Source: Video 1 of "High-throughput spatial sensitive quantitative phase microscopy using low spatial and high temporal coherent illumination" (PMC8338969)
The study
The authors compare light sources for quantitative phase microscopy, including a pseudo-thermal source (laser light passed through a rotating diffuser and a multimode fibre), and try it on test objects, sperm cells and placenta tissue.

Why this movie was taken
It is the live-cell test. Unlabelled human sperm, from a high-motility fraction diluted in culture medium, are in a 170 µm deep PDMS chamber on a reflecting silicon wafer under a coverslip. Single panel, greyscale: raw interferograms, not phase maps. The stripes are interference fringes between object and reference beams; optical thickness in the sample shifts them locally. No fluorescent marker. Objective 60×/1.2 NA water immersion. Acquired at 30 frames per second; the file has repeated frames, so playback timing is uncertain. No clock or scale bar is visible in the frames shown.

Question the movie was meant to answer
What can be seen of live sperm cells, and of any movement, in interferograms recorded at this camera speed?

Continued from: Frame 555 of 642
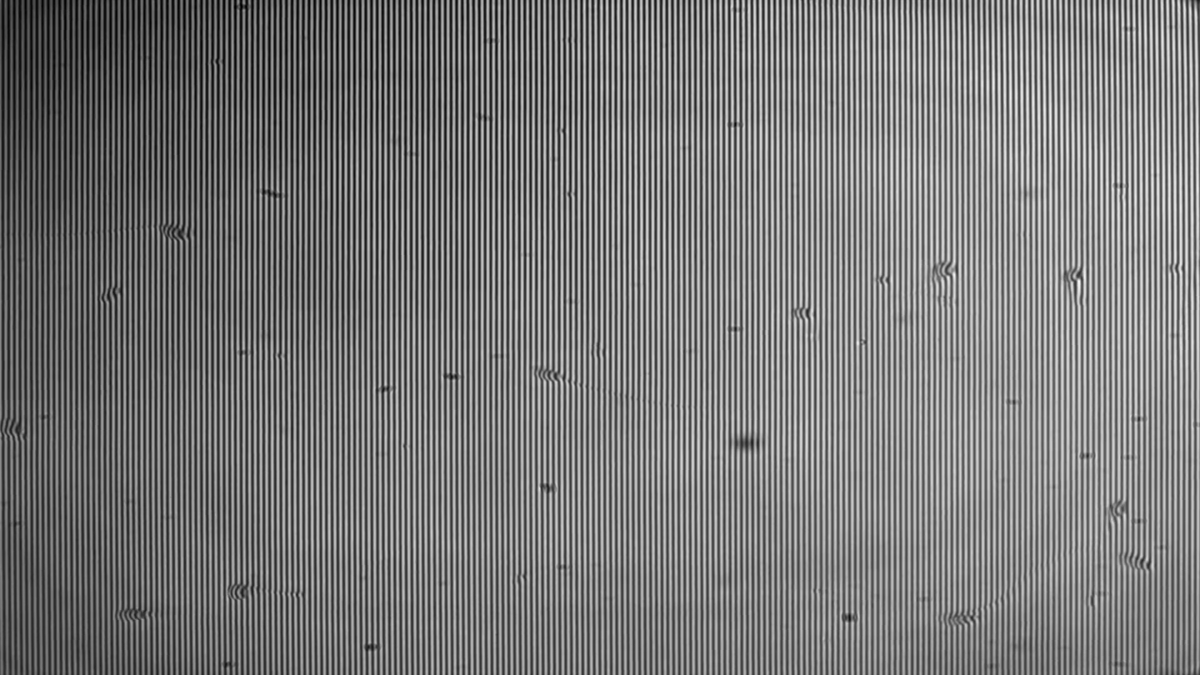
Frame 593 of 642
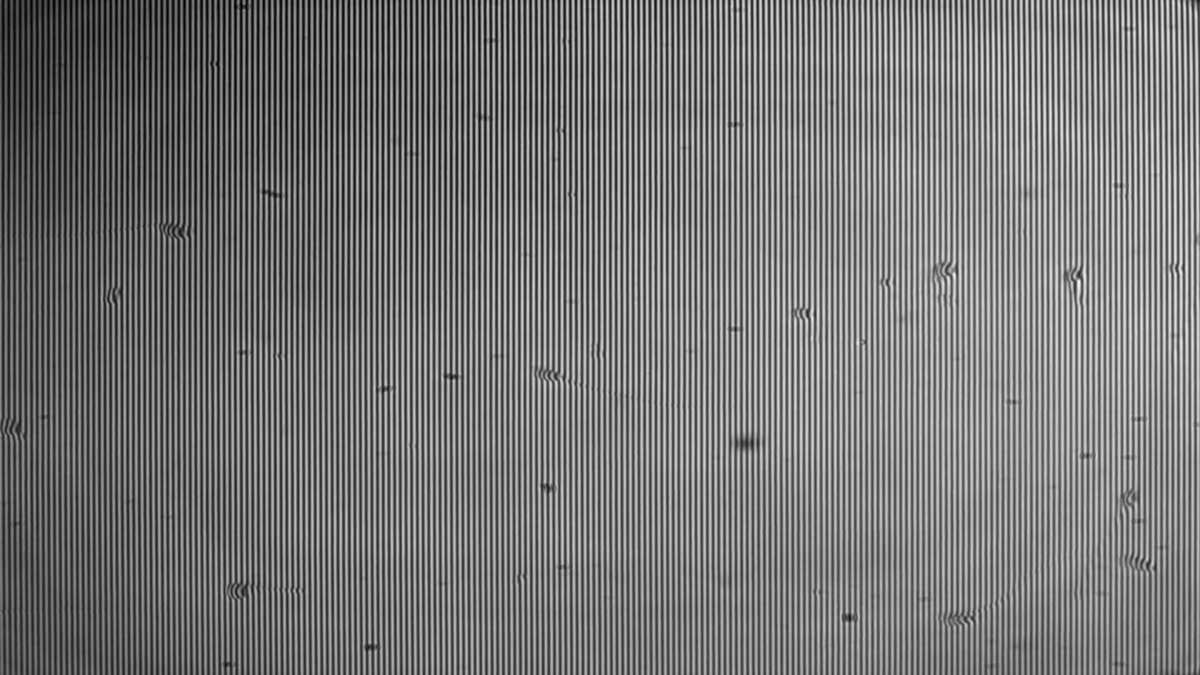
The newcomer swims out of view across the left border, still under its own thrust. It covers the last four or so head lengths in uneven strides: a large one, two progressively shorter ones, then another large one. Its head stays mostly elongated and keeps bobbing, and a trace of tail follows it over the border. Recovery just before leaving again favours sampling different beat phases over failing thrust.

The lower-right cell is now the clearest swimmer still fully in view. Its head first swings slightly left and narrows, then swings right; most of its climb, nearly half a head length, comes late. It ends broader and tilted, its thin tail running down to the knobbed end, fitting flagellar rocking with weak net progress.

A faint distortion appears late at the right border, above the small round body. It belongs to the right-edge swimmer, whose tail has stayed along the border below it, so this cell is rocking in and out of view rather than returning. The far-left rod turns in place, probably tumbling. The central and lower-left cells remain fixed.

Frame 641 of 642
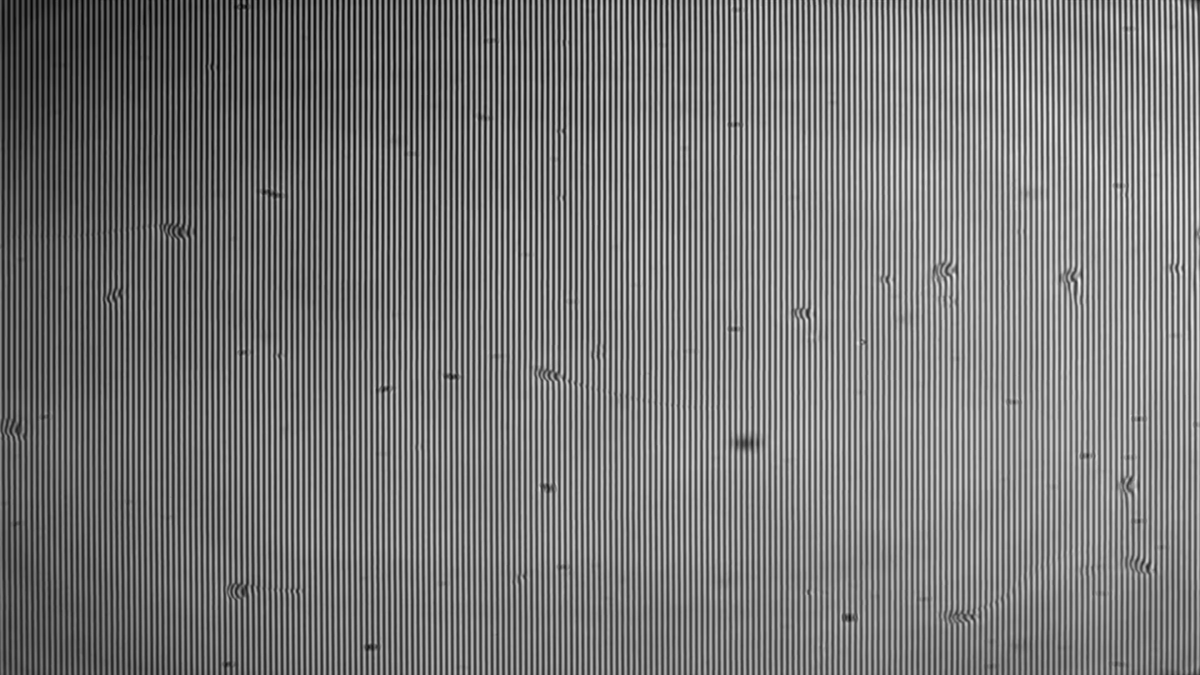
With the newcomer gone, the lower-right sperm is the only clear swimmer fully in view, and it still makes slow progress. It climbs nearly one head length in small steps while its head narrows, broadens as it swings right, then narrows again on swinging back left. Its flagellum is therefore probably still beating, with much of the visible motion spent on rocking or rolling rather than advance.

The pivoting cell's head edges left and back while the trace beneath it turns a few degrees between straight down and lower right. Its slow turns, with no beat, do not show whether it is alive. The faint distortion at the right border flickers without entering; the tail still trailing below shows that the right-edge swimmer is rocking at the edge of view.

The curved trace at right now shows farther along, still joined to the lower head, which supports its being that cell's tail. The central and lower-left cells stay fixed, while the upper-left head has crept up by about a third of a head length over the movie with its tail reangled, so it is not rigidly held. Overall, the interferograms separate progressive sperm from cells that only turn or stay still and capture head rocking, but they do not resolve the flagellar beat.

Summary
Human sperm are self-propelled: in other work, dynein slides microtubules in the flagellar axoneme, sending bends down the tail that push the dense head forward. Here, swimmers cross a population that mostly holds position, and the small movements of the others point in different directions, so a shared current cannot explain their travel.

The weaving sperm heads down and right from below the central cell, and its head leaves soon after frame 263. The right-edge swimmer climbs about ten head lengths, slips past a small round body between frames 289 and 377, then rocks at the right border with its tail in view to the end. A newcomer appears at frame 263 and crosses nearly the whole field leftward, exiting by frame 593. The lower-right cell climbs about nine head lengths over the entire movie.

Swimmers' heads swing from side to side and change apparent shape as they advance, probably rocking and rolling as the tail beats. One cell turns slowly without travelling, while the central and lower-left cells keep head and tail fixed. At 30 frames per second the movie would last about 21 s, but repeated frames make real time unsafe.

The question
The movie answers partly. Live sperm heads are clearly detected without label, because they bend the fringes strongly; some tails appear as faint ripples, as in the central cell at frames 1 and 641. Converting the same fringes to phase brings out much longer stretches of tail, as in the companion phase movie of this field. Whole-cell movement is clear: the weaving sperm by frame 199, the newcomer between frames 289 and 451, and the slow lower-right cell from frame 1 to 641. Head rocking shows even over two-frame intervals (259, 261, 263).

The flagellar beat is not resolved: swimmers' tails show a new bend from sample to sample. The newcomer's head bobs about every seven frames, but a faster, undersampled beat could give the same repeat. Beat frequency, reliable speeds and head thickness cannot be read directly from these raw interferograms.

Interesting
First, progress differs widely within a high-motility fraction: per frame, the newcomer advances roughly seven times faster than the lower-right cell, and most cells do not travel. I am confident of the difference, not its cause. The lower-right cell's tail ends in a knob about four head lengths behind the head, probably a coiled or folded tip, which could weaken its thrust; energy supply or surface drag could also contribute. Imaging the tail tip in focus, viability and mitochondrial-potential dyes, and a non-stick chamber coating would help separate these.

Second, head shape and fringe strength change repeatedly during swimming. Much of the elongation simply follows which way the swinging head points, exaggerated by a sideways-stretched picture. The remaining changes in width and strength probably reflect rolling or tilting of a flat head, with moderate confidence, but defocus and undersampling could mimic them. Phase reconstruction at several hundred frames per second, with numerical refocusing, would test it.

Third, the pivoting cell turns by about 25 degrees and back over hundreds of frames without any visible beat. Tethered live human sperm revolve while beating at about 20 per second [PMC5680276], so passive turning of an immotile, loosely attached cell is at least as likely; confidence is low either way. The still cells may be dead or more firmly stuck. Depth measurement, gentle flow to detach them and a membrane-integrity dye would distinguish these states.

